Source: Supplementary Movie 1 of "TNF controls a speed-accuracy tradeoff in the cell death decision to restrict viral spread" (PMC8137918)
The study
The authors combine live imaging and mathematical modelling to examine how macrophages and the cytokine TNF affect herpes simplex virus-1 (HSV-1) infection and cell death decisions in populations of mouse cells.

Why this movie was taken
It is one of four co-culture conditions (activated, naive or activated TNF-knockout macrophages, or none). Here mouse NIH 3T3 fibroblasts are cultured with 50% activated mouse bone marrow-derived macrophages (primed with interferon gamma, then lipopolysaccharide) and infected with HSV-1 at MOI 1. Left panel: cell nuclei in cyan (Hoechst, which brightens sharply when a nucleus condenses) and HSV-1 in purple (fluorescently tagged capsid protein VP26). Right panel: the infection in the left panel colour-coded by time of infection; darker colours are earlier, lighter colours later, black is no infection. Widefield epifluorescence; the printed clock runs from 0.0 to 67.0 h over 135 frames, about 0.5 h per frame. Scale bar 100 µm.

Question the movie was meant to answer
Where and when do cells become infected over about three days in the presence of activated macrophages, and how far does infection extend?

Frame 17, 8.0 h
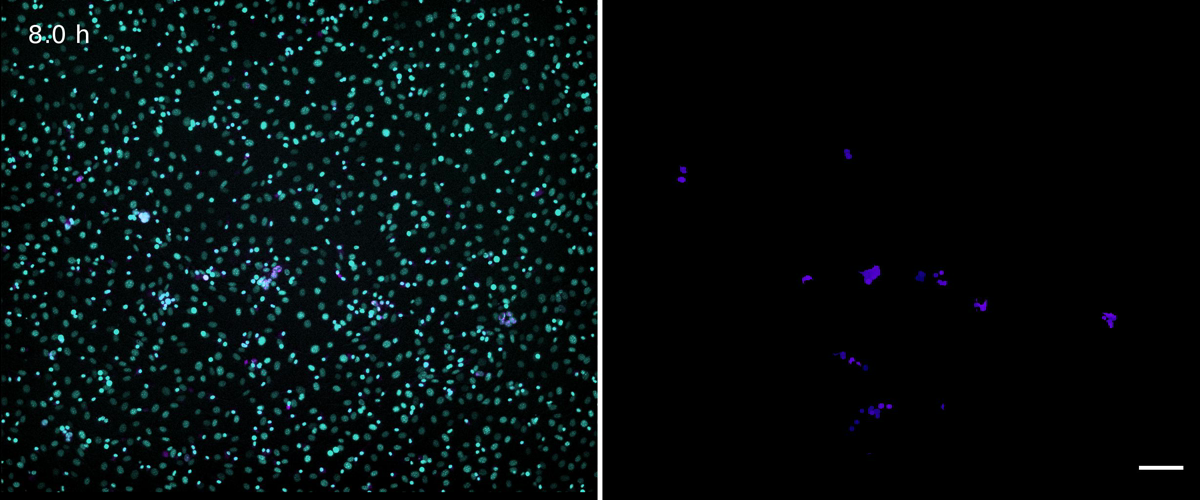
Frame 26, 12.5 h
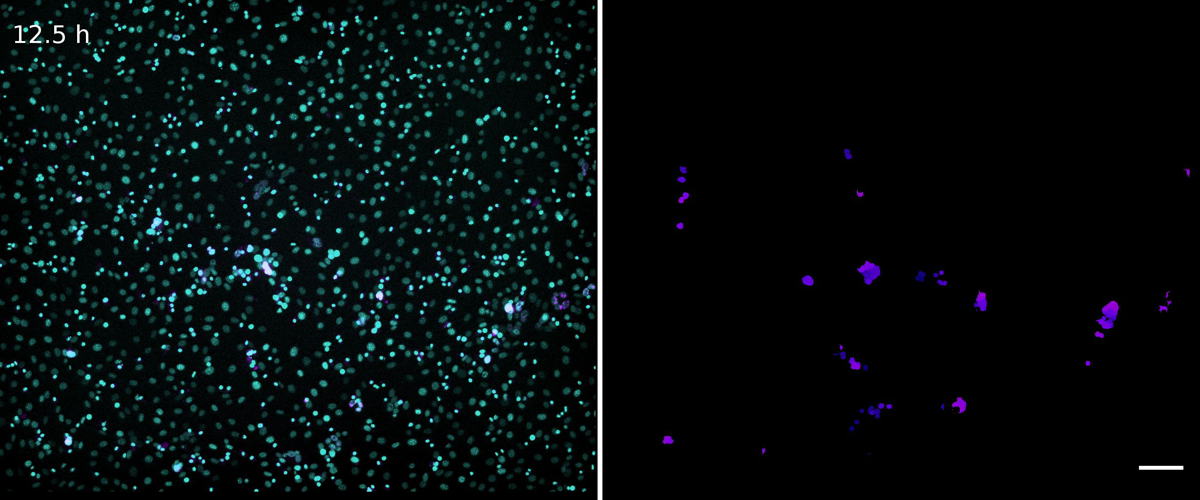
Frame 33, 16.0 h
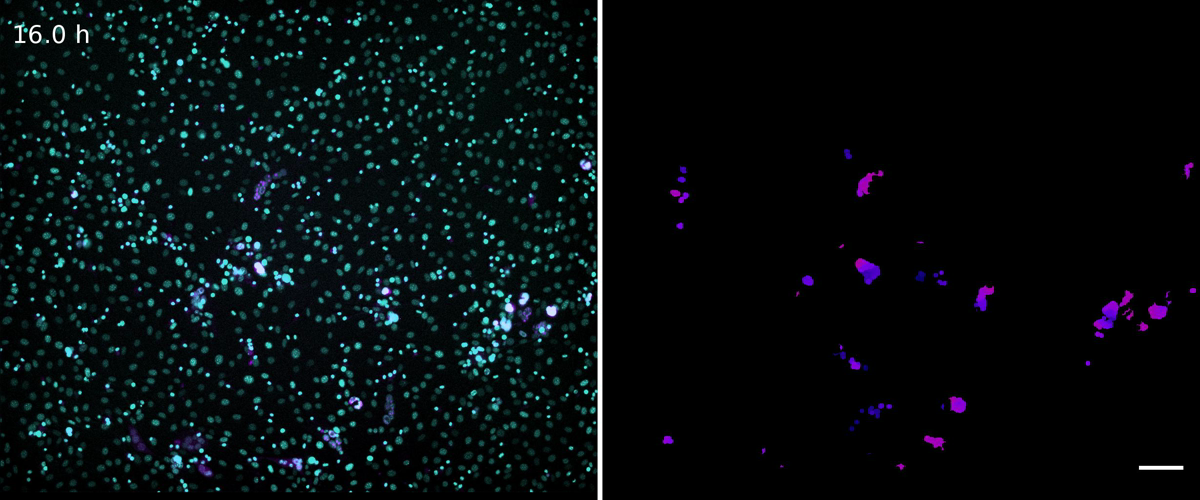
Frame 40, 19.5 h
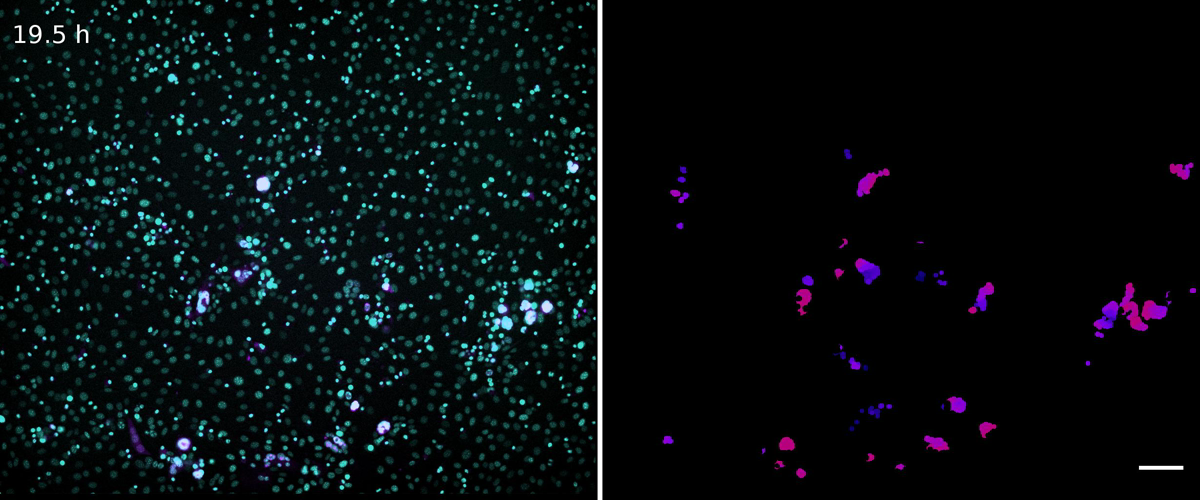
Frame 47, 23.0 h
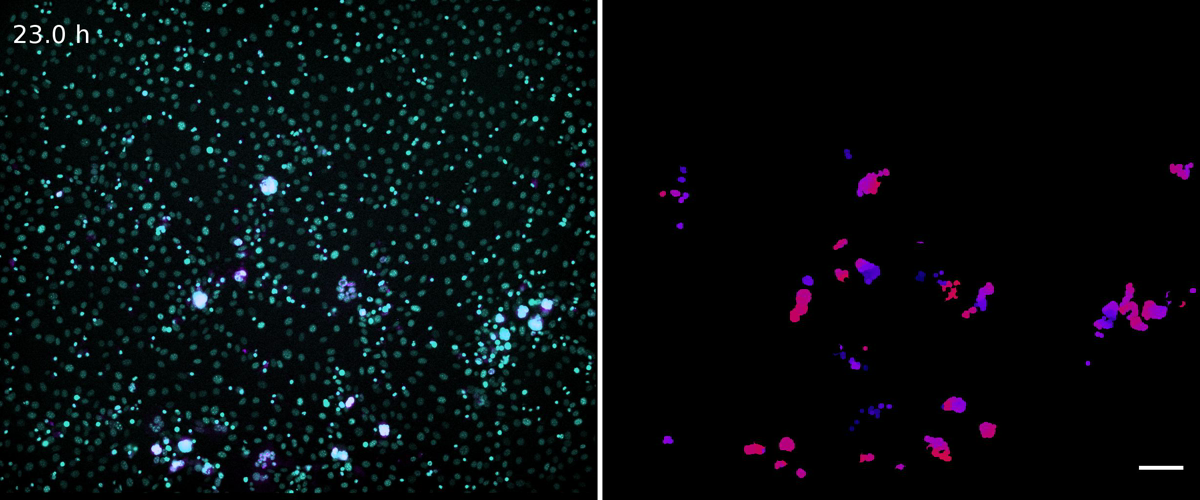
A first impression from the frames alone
Nuclei gather and pale before VP26 is visible, then condense together. Seen: several foci repeat one order. Oval nuclei pack into a rosette, ring or column and pale, VP26 appears an hour or more later, and after about 5–6 h all nuclei of the group collapse into one Hoechst-bright mass within about 0.5–1 h. The rosette gathers from 18 h, is VP26-positive from about 21 h and is one mass by 26 h. Inference: fusion starts before detectable late capsid protein, and one death decision then kills the whole syncytium. Established: HSV-1 fusion needs viral glycoproteins, but many laboratory strains fuse cells little, so early, regular fusion in this culture deserves explanation. Simple contraction of neighbouring infected cells is the main alternative.

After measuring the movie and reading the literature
Infected cells' nuclei gather, then often condense together
In herpes-infected mouse fibroblast cultures, nuclei packed together about one to two and a half hours before the tagged virus protein was visible in 7 of 9 groups followed by eye, and 7 of 9 later condensed into one mass, as expected (but not tested with a membrane marker) if the cells had fused.

The tests that would settle the first reader's explanation cannot be done here: there is no membrane or cytoplasmic dye and no sequence of the virus stock, frames are 0.5 h apart, and I did not test shared death against a chance model. Fusion and a single death decision remain inferences.

The pattern itself is partly real. I followed nine groups chosen because they stood out. In 7 of 9, nuclei packed into a rosette, ring or column about 1-2.5 h before VP26 was visible. In the rosette, nuclei assemble over frames 36-39, VP26 rises from frames 40-41, and separate nuclei at frame 52 are one mass at frame 53. Two groups named by the first reader do not fit: the left column packs and becomes positive together, and the central focus is positive when it forms.

Seven of nine condensed as a group, six of them within an hour. The central focus condensed unevenly, and the Movie 3 group had not condensed over 12 h after VP26. The delay from VP26 was about 5-9 h, wider than stated.

Paling is not a general step: it fell in 1 of 4 groups measured, was flat in two, and rose in the rosette.

Choosing foci from the right-hand map instead, Movie 4 gives packing first in 7 of 11, VP26 first in 3 and the same frame in 1, with 28% of control points also passing the packing threshold. The same measure does not discriminate in the three macrophage movies.

Macrophages are not needed, since two groups show the sequence without them. Cell fusion is the best reading for these groups. In two, VP26 fills one outline round the nuclei, and in the upper group a late-joining part leaves at the moment of collapse. But VP26 outside nuclei stayed near zero in Movie 4A while I measured it, so the common outline is not general, and contraction of separate cells is not excluded. VP26 is a late protein with a tag that must mature, so the lead does not show that fusion precedes late expression.

The passages of the paper and review file that I searched do not mention syncytia, and nuclei are treated as single cells. Fig. 1 shows maps only. Collective death of HSV-1 syncytia is already described, and a KOS mutant can be syncytial where its parent is not. What is left is a caution: infection and death counted per nucleus may not be independent in fused groups. Whether fusion hastens death without TNF rests on two chosen groups, with the Movie 3 group against it.

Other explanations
1. Contraction or clumping of separate infected cells, dying near-synchronously: about 15%. For: no membrane marker, common outline in only 2 groups. Against: those 2 outlines, ring shapes, collapse within 0.5-1 h in 6 of 9. 
2. Macrophages gathering, or clustering round corpses: under 5% as general cause. For: small bright macrophage-like nuclei crowd dead foci and spoil the count in co-cultures (control packing 36-70%). Against: same order in two macrophage-free groups. 
3. Detection lag of VP26 makes fusion look early (adds to fusion): about 65% for most of the lead. For: VP26 is late and its tag matures slowly (established knowledge); lead only 1-2.5 h. Against: lead not fixed, VP26 first in 3 of 11. Untested. 
4. Fusion-from-without by incoming virions: about 5%. Against: groups keep forming at about 6-20 h. 
5. Apparent paling is field fading, flattening or choice of pale examples: about 70%; only 1 of 4 groups fell. 
6. A syncytial variant in the KOS-derived stock: about 50%, untested, no sequence.

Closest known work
Nearest, opened (keyword passages): PMC13556964, a review of syncytium-forming HSV-1, which says synchronized collapse of the giant cells, with nuclear fusion and premature chromatin condensation, is distinct from single-cell death. Same: collective death of HSV-1 syncytia. Differs: a tumour-therapy review with no packing-to-VP26 timing in the passages read. 
PMC10535440 (opened, keyword passages): a UL24 mutant in KOS forms syncytia; parental and rescue KOS plaques do not in Vero cells. Differs: plaque endpoint. 
PMC12499918 (opened, keyword passages): HSV-1 evolves quickly to syncytial plaques in Vero cells; abstract reports collective syncytia for gK mutants. Differs: no death timing in the passages read. 
Abstract only, not opened: PMC10892784 (hyperfusogenic ANG v KOS), PMC3432071 (VP26 tagging and nuclear aggregates). 
Left as new: only the live order and rough timing in 3T3 cells with KOS VP26-tagged virus, 9 chosen groups.

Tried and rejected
Blob detector for condensed masses: found only 3 in the main movie and missed the f53 rosette mass. Saturated-pixel count: near zero even for condensed masses, because colours are not clipped in green there. Local nuclear count at map-defined foci in the three macrophage movies: controls cross the threshold at 36-70%. Template-tracked ROIs drift before a group forms, so early counts are approximate; centres read by hand for Hoechst ratios. Paling as a general step: rejected, 1 of 4. Movie 5 was opened first as a control by mistake (cornea).

